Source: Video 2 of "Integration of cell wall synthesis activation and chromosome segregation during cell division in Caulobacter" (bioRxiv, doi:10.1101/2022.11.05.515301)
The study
The authors use time-lapse imaging, genetics and single-molecule tracking in the bacterium Caulobacter crescentus to study how the division cell wall synthases FtsW and FtsI are regulated, including by the FtsZ-binding protein FzlA.

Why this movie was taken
It is an example of the single-molecule tracking data. The strain is ftsWI* (FtsW F145L/A246T with FtsI I45V), mutations already known to make cells constrict faster. Halo-FtsW is the only copy of FtsW, sparsely labelled with the dye JF646, so that single molecules appear as bright spots; the cell body is not labelled. Single panel, greyscale epifluorescence, focused at the middle of the cell's depth. Cells were synchronised and imaged about 60-90 min later. Exposures were 500 ms, taken continuously; the movie covers about 140 s. The file has fewer frames than this implies, so use the printed clock (0.0 to 138.5 s). Scale bar 500 nm.

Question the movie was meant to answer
How does the position of a single labelled FtsW molecule behave over time, if it changes at all?

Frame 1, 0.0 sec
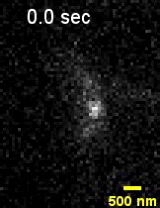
FtsW sits in the inner membrane of this Caulobacter cell, where it polymerises lipid II into glycan strands, while its partner FtsI crosslinks them into the wall. Together they build the septal peptidoglycan as the envelope constricts. On the cytoplasmic side, FtsZ filaments treadmill and organise the division site, and FzlA binds FtsZ and is thought to help signal to the synthases. The ftsWI* mutations make constriction faster, probably by shifting the enzymes toward an active state. In E. coli, FtsW molecules moving slowly along the division plane are thought to be synthesising, whereas faster ones follow FtsZ treadmilling and are inactive. The movie can therefore test whether a molecule stays put, diffuses, or moves directionally around the septum.

At the start, one FtsW molecule is probably held at or near the division site. It forms a compact spot, close to the size expected from optical blur, even though the 500 ms exposure would smear a freely diffusing membrane protein. A faint, bent haze extends to either side of it, probably the cell body, seen through autofluorescence or mobile labelled FtsW. The spot lies within that haze, but without a cell outline or septal marker its midcell position is inferred. One frame cannot separate a stationary molecule from a slowly moving one.

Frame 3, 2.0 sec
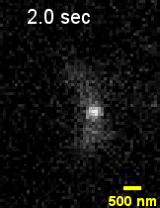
The FtsW molecule stays held in one place over these two seconds, which strengthens the view that it is bound at the division site rather than roaming the membrane. Its spot remains compact and shifts by less than about one camera pixel (roughly 90 nm), no more than the localisation scatter expected from so few photons. A freely diffusing membrane protein of this size, at perhaps 0.05 µm²/s, would typically wander over half a micrometre in this time.

Directed motion is not excluded. In other bacteria, synthesis-linked FtsW moves at around 10 nm/s, giving only about 20 nm here, and FtsZ treadmilling at around 30 nm/s would give about 60 nm, still hard to resolve. The molecule could therefore be synthesising, following FtsZ or simply anchored. The faint haze continues on both sides of it, consistent with a position between the two halves of the cell.

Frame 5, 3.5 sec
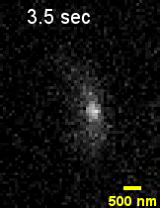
The FtsW molecule remains confined, so whatever tethers it, probably the division machinery, has held for at least 3.5 s. Its centre still lies within about one camera pixel of where it began. Over that time FtsZ-treadmilling speed would carry it roughly 100 nm and synthesis-linked speed only about 35 nm, so the faster mode is just starting to become testable. Circumferential movement could also be partly hidden, because a molecule at the side of the cell would travel mostly toward or away from the objective.

In the latest exposure its signal is less sharply peaked and stretched along the cell's long axis, having been compact a second earlier. Motion around the septum should smear it across the cell instead, so this is not evidence of directed movement. Photon noise, slight defocus, brief jiggling on its tether or a second labelled FtsW passing nearby could all explain it; one frame cannot decide.

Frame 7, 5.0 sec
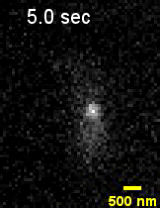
The FtsW molecule is still held at the division site after 5 s, and its spot is more compact again, so the stretching along the cell at 3.5 s was a passing fluctuation, most likely photon noise or brief jiggling. It gives no sign that the molecule had let go or was sliding along the cell.

Its centre has, however, edged about 60-70 nm across the cell from where it started, in small increments that all go the same way. That is under one camera pixel but more than the 20 nm or so by which the position scatters, and it is close to the 50 nm that synthesis at 10 nm/s would give. Slow movement around the septum is therefore as plausible as slack in a tether. Steady FtsZ treadmilling at about 30 nm/s would have carried it some 150 nm, so sustained fast motion across the face of the septum is weakly disfavoured, although travel along the line of sight could still hide it.

The haze is about twice as strong in one half of the cell at 4.5-5 s, as expected if labelled FtsW were diffusing in the membrane.

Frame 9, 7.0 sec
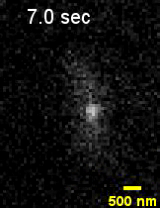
The FtsW molecule stays bound at the division site for a seventh second, so its attachment outlasts anything expected from a chance pause in diffusion. Its centre hardly moves between 5 and 7 s and lies roughly 70-80 nm across the cell from where it began. Synthesis at 10 nm/s would total about 70 nm by now, so slow movement is possible, but a single early shift on a flexible tether would look the same. Steady FtsZ-treadmilling speed would have carried it about 210 nm, so sustained fast motion across the face of the septum looks increasingly unlikely. The spot's peak is dimmer and less regular at 7 s, within the photon noise already seen.

The haze now shows about equally on both sides of the molecule, so the imbalance at 5 s did not persist. One half brightens as the other dims, which fits labelled FtsW diffusing through the membrane better than noise. It traces a curved body about 3 µm long, with the molecule near its middle, which strengthens the inferred midcell position, although the cell ends remain indistinct.

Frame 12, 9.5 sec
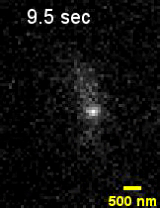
The FtsW molecule is still held at the same site after 9.5 s, so the division machinery, or the septal wall it is working on, probably keeps it tethered. Its spot has sharpened to a compact, brighter peak, while its centre stays within about one camera pixel of where it was at 7 s. The dimmer, irregular peak at 7 s was therefore not the dye failing or the enzyme letting go. Photon noise, a small change in focus or less jiggling during the exposure could explain the sharpening, and it need not mean a change in activity.

Steady treadmilling-speed motion would by now have covered about 285 nm, so it is further disfavoured unless it runs along the line of sight. Synthesis-linked movement at 10 nm/s would total about 95 nm, only now reaching the size of a pixel, so a slow synthesising enzyme and an immobile one still look alike.

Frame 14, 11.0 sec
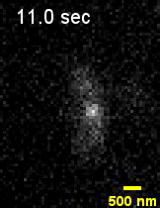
The FtsW molecule remains held at the division site at 11 s, with no new advance across the cell since 5 s. Its centre stays within about 25 nm of its 9.5 s position and roughly 70 nm from where it started. Its signal becomes broader and less dominated by a single peak, which could come from photon noise, slight defocus or jiggling on its tether. Synthesis at an uninterrupted 10 nm/s would total about 110 nm by now, so a slower or interrupted run around the septum fits, and so does an enzyme that shifted once and stopped, especially if part of the path runs along the line of sight.

The haze strengthens in the cell half that was fainter at 9.5 s, while the other half dims slightly. Another labelled FtsW diffusing through that membrane would produce this blur. Signal on both sides still fits a molecule held near midcell.

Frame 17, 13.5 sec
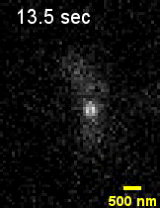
The FtsW molecule advances across the cell, about 60 nm between 11 and 13.5 s, in the same direction as its first shift, and its spot is compact again after looking broad. The broadening at 11 s was therefore not the start of release into the membrane.

The two shifts add up to about 120-130 nm since the start, an average near 9 nm/s, which is the direction and speed expected of a synthesising enzyme moving around the septum. In E. coli, FtsW and FtsI engaged in synthesis move at about 9 nm/s and those following FtsZ at about 30 nm/s (PMC9525312). The total exceeds localisation scatter, but slack in a tether or drift of the whole cell could still produce it; continued displacement the same way would strengthen directed motion.

The spot's two side-by-side peaks are too close together to be resolved optically as two FtsW molecules, so photon noise is the likelier cause. The haze remains on both sides, and the half that strengthened at 11 s fades again.

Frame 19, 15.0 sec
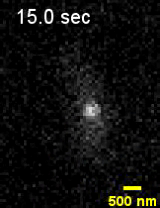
The FtsW molecule holds its new position at 15 s, neither continuing its advance around the septum nor springing back to where it started. Its centre stays within about 15 nm of the 13.5 s position, although dimmer signal now extends across the cell on one side. A synthesising enzyme at 10 nm/s would add just 15 nm over this interval, so a brief lull means little. An elastic tether would tend to pull the molecule back, so its failure to return slightly favours real progress, now about 120 nm since the start.

The two side-by-side peaks have merged into one irregular maximum, which supports the earlier reading that they were noise within one molecule's image.

The haze has weakened toward the cell end where it was strongest at 13.5 s, but it remains on both sides of the molecule, as expected from mobile labelled FtsW.

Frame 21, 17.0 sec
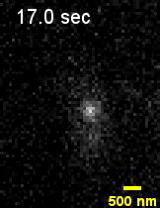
The FtsW molecule advances again across the cell by 17 s, so its movement around the septum is directional overall although it comes in uneven steps. Its centre is about 30 nm beyond its 15 s position and about 140-150 nm from where it started. The small shift along the cell at 16 s reverses a second later, and is scatter rather than progress.

The average since the start is about 8 nm/s, close to synthesis-linked FtsW in E. coli and well short of the 500 nm that treadmilling at 30 nm/s would give. An enzyme extending glycan is therefore favoured over one that is stationary, while drift of the whole cell remains possible.

The haze weakens in one cell half and persists in the other.

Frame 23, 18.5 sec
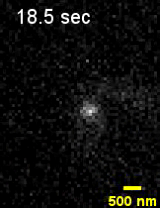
The FtsW molecule stays at the division site through 18.5 s, close to its 17 s position and about 150-160 nm across the cell from where it began. Its signal is more ragged, spread to both sides of the peak, which fits photon noise or jiggling better than a step. The net displacement remains near 8 nm/s on average, still consistent with slow synthesis around the septum.

The larger change is in the rest of the cell. The haze fades in both halves together, to well under half its 16 s strength. Until now the two halves had traded brightness, one rising as the other fell while the total held steady, as expected of a few labelled FtsW molecules diffusing through the membrane. A sudden loss from both halves suggests that one or more of these mobile molecules bleached, although moving out of focus could contribute.

A separate faint band lights up beside the cell, about 0.8-1.8 µm from the bound molecule and nearly at right angles to the body. It is probably another mobile FtsW in a neighbouring cell.

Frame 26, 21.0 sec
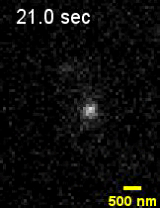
The FtsW molecule is still held at the division site after 21 s and makes little progress over these 2.5 s. Its signal becomes compact again by 20 s, so the ragged spread at 18.5 s was not a release into the membrane. Its centre stays within about 20 nm, leaving it about 150 nm across the cell from its starting point. The average over the movie is about 7 nm/s, so slow synthesis with short lulls still fits better than a fixed enzyme or treadmilling.

The band beside the cell is gone by 20 s, so whatever made it has moved away or out of focus. The remaining haze in the cell itself holds at its new low level. At 21 s a faint patch appears about 1.4 µm from the bound molecule, where the curved end of the cell lay in the earlier haze. It is probably a remaining mobile FtsW visiting that pole, which would show that unbound molecules still roam the whole cell, though it is close to background.

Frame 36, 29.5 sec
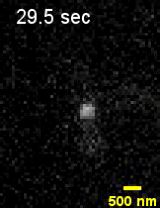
The FtsW molecule moves further around the septum, with its centre shifting about 80 nm across the cell between 21 and 29.5 s and almost nothing along it. That is about 9 nm/s, close to the speed of synthesis-linked FtsW in E. coli, and it continues the direction of the earlier shifts. The total is now about 225 nm in 29.5 s, too far for slack in a short tether. The enzyme is therefore probably extending glycan strands. Drift of the whole cell could mimic this, as its outline is not labelled.

The patch near the pole at 21 s does not persist. The haze in the cell lies mostly in the opposite half from 26 s, reaching about 1 µm from the bound molecule, while its total stays steady. This fits a mobile labelled FtsW exploring the membrane, and it contrasts with the molecule held at the septum. By 29.5 s the separate band beside the cell brightens again.

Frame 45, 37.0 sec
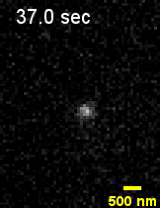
The FtsW molecule keeps going the same way but slows, its centre advancing only about 35-40 nm across the cell between 29.5 and 37 s, where 10 nm/s would give 75 nm. It is now about 260 nm from where it started. A molecule circling the septum at constant speed should appear to slow like this as it nears the flank of the cell, where its path turns along the line of sight. A real slowing of synthesis would look the same.

The faint haze in the cell drops to less than half within about 1.5 s after 31 s, in both halves, and does not return by 37 s. Bleaching of a mobile FtsW explains this best, leaving the bound molecule almost alone in this cell. The band beside the cell is present at 30-31 s and again from 33.5 to 35 s, then fades by 37 s. It comes and goes independently of the haze and occupies the same place each time, so it is probably a mobile FtsW in a neighbouring cell.

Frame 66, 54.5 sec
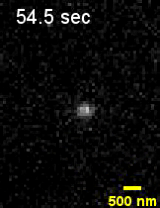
The FtsW molecule reaches one flank of its path and begins to turn back, as an enzyme circling the septum would appear to do when seen from the side. Its centre moves another 45 nm or so outward between 37 and 42 s, stays about 310 nm from its starting position until roughly 50 s, then returns by about 30 nm by 54.5 s. Near a flank the path runs toward or away from the objective, so a processive molecule seems to stand still before its image reverses. A pause followed by true backward motion is the main alternative; in Staphylococcus aureus some FtsW and partner molecules do switch between clockwise and counter-clockwise travel (PMC10994846). The spot's loose outline at 45 s and sharper peak by 48.5 s do not change its position.

The band beside the cell returns around 43, 49 and 52 s, about 0.8-1.8 µm from the molecule, and is gone at 54.5 s. It keeps appearing after the haze in this cell has vanished, which supports mobile FtsW in a neighbouring cell.

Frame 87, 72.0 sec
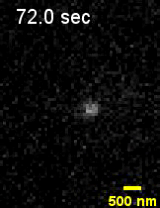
The FtsW molecule now travels steadily back across the cell, opposite to its first run, most likely because it has rounded the flank of the septum and is crossing the other face. From 57 to 72 s its centre advances about 165-170 nm, with little movement along the cell. The speed is about 11 nm/s, close to synthesis-linked FtsW in E. coli, whereas FtsZ treadmilling at 30 nm/s would have given about 450 nm. The enzyme is therefore probably inserting glycan strands rather than following FtsZ.

The return makes simple drift of the whole cell less likely, since drift would have to reverse. A synthase that reversed on the same face would give the same image, because the two faces are not distinguished.

The band beside the cell recurs around 60 and 66 s in the same place, so the neighbouring cell does not move along with the molecule.

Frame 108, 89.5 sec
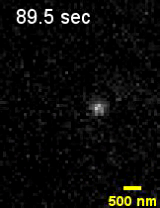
The FtsW molecule continues across the septum, which makes processive synthesis the best reading so far. Its centre advances another 210 nm or so across the cell between 72 and 89.5 s, with only about 40 nm along it, at a steady 11-12 nm/s. It passes its starting position at about 81 s and by 89.5 s lies about 100 nm beyond it.

Since 57 s it has covered about 385 nm in one direction, too far for slack in a short tether. FtsZ treadmilling at 30 nm/s would have carried it over 500 nm in this interval alone, so glycan insertion by an active FtsW-FtsI* complex probably drives it. The projected speed is a lower limit where the path curves toward or away from the objective.

The band in the neighbouring cell keeps its place while the molecule moves, which argues against drift of the field. Movement of this cell alone is not excluded, and without an outline the septal orientation rests on the early haze.

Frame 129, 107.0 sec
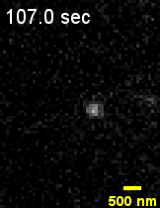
The FtsW molecule reaches the opposite flank of its path and turns back, repeating there what it did at the first flank. Its centre moves only a few nanometres further out to about 93 s, roughly 110 nm beyond its starting position, then returns by about 130 nm by 107 s at close to 10 nm/s, with some 50 nm along the cell.

The two turning points lie about 420 nm apart across the cell and about 45-50 s apart in time. That distance suits the width of a constricting septum. If the molecule is circling at constant speed, half a turn of such a ring in that time means about 14 nm/s along the wall, somewhat above the projected speed and still about half of E. coli treadmilling speed. Two reversals on one face are possible, but turning at both edges is what a ring seen from the side predicts.

Faint signal between 101 and 103.5 s lies about 0.8 µm from the molecule, at the near end of the neighbouring band, and at 107 s it is about 1.6 µm away. A mobile FtsW moving along that cell would explain both.

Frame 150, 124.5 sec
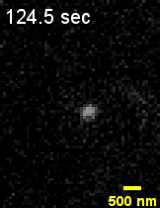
The FtsW molecule keeps crossing the septum in its second return run without letting go, still best explained by processive glycan synthesis. Its centre moves another 160 nm or so back toward the first flank between 107 and 124.5 s, at about 10 nm/s, with some 50-60 nm along the cell. Most of the gain falls between 110 and 118.5 s, after which it slows. That could be a pause, scatter, or the path beginning to curve along the line of sight.

The molecule stays inside the 420 nm strip marked by its two turning points, as it should if it is confined to a septal ring. The component along the cell does not fit a ring exactly perpendicular to it. A tilted ring or slight rotation of this cell could contribute, although the neighbouring band has barely moved.

That band strengthens at 117-124.5 s, about 0.8-1.8 µm from the molecule, and changes shape from exposure to exposure, as mobile FtsW in the neighbouring cell would.

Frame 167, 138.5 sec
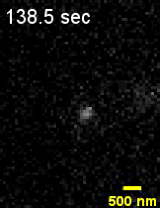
The FtsW molecule stays bound to the end of the movie and slows as it approaches the first flank again. Its centre moves about 75 nm further across the cell and 50 nm along it in 14 s, about 5 nm/s across, with little gain between 129.5 and 136 s. It finishes about 50 nm short, across the cell, of where it turned near 45 s. Slowing there is expected of a molecule rounding the edge of the septum, though slower glycan insertion or a pause is possible. The dimmer final spot is still present and does not show bleaching.

Over the movie the molecule crosses the cell one way, back, and again the first way, at roughly 7, 11 and 9 nm/s in projection, with brief apparent stops only where it turns. That pattern fits a synthase circling the septum processively, about one full turn between the first flank and the end, and well below treadmilling speed. It has also ended about 165 nm along the cell from where it stood at 93 s, which a fixed flat ring does not explain.

The band beside the cell stays bright, most likely mobile FtsW in the neighbour.

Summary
FtsW polymerises septal glycan in the Caulobacter inner membrane, FtsI crosslinks it, and FtsZ, with its partner FzlA, organises and helps activate them. The labelled FtsW\*\* molecule stays bound near midcell from 0 to 138.5 s, with no visible release, but it does not stand still.

FtsW\*\* travels back and forth across the short axis of the cell. It moves about 310 nm toward one flank by 42-45 s at about 7 nm/s, and turns there over several seconds. It then crosses about 420 nm to the opposite flank by 93 s at about 11 nm/s, turns again, and comes back about 370 nm by 138.5 s at about 9 nm/s, slowing at the end. Movement along the cell is small until about 93 s, then adds up to about 165 nm. The cell-shaped haze around it, probably a few labelled FtsW\*\* molecules diffusing in the membrane, drops abruptly at 16-18.5 s and again at 31-32.5 s, as expected if they bleach.

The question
The position changes continually and directionally. A molecule moving processively around the division ring, seen from the side, would sweep from flank to flank and seem to slow at each edge, and this is the best reading. If so, half a turn of a ring about 420 nm wide takes about 47 s, or about 14 nm/s along the wall. That lies nearer the roughly 9 nm/s of E. coli FtsW engaged in synthesis than the roughly 30 nm/s of FtsW following FtsZ (PMC9525312), so active glycan synthesis probably drives it. Drift of the field is unlikely, because signal from a neighbouring cell stays in place. The movie cannot tell a full circle from reversals on one face, since a smooth sweep and a zigzag describe the path about equally well. It also has no septal marker or test of synthesis, and one molecule cannot show what the mutations do.

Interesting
1. FtsW\*\* remains bound and moving for at least 138.5 s, covering about 1.1 µm in projection, so the enzyme may be highly processive. I am confident of the movement, less so that it is synthesis. Blocking lipid II supply or FtsI should stop it, whereas slowing FtsZ treadmilling should not.

2. FtsW\*\* turns at both edges of the same strip. Circling is likelier than true reversal, but in Staphylococcus aureus some FtsW and partner molecules do reverse (PMC10994846). Three-dimensional tracking, or cells stood on end, would decide. The same data could explain the late shift along the cell, perhaps a tilted septum or a small movement of this cell.

3. Bound and mobile FtsW\*\* appear to coexist. Early on, one half of the cell brightens as the other dims while the total holds, which fits a few freely diffusing molecules; I am fairly confident of this. The separate band beside the cell is probably a similar molecule in a neighbour. A membrane outline and faster exposures would test both.

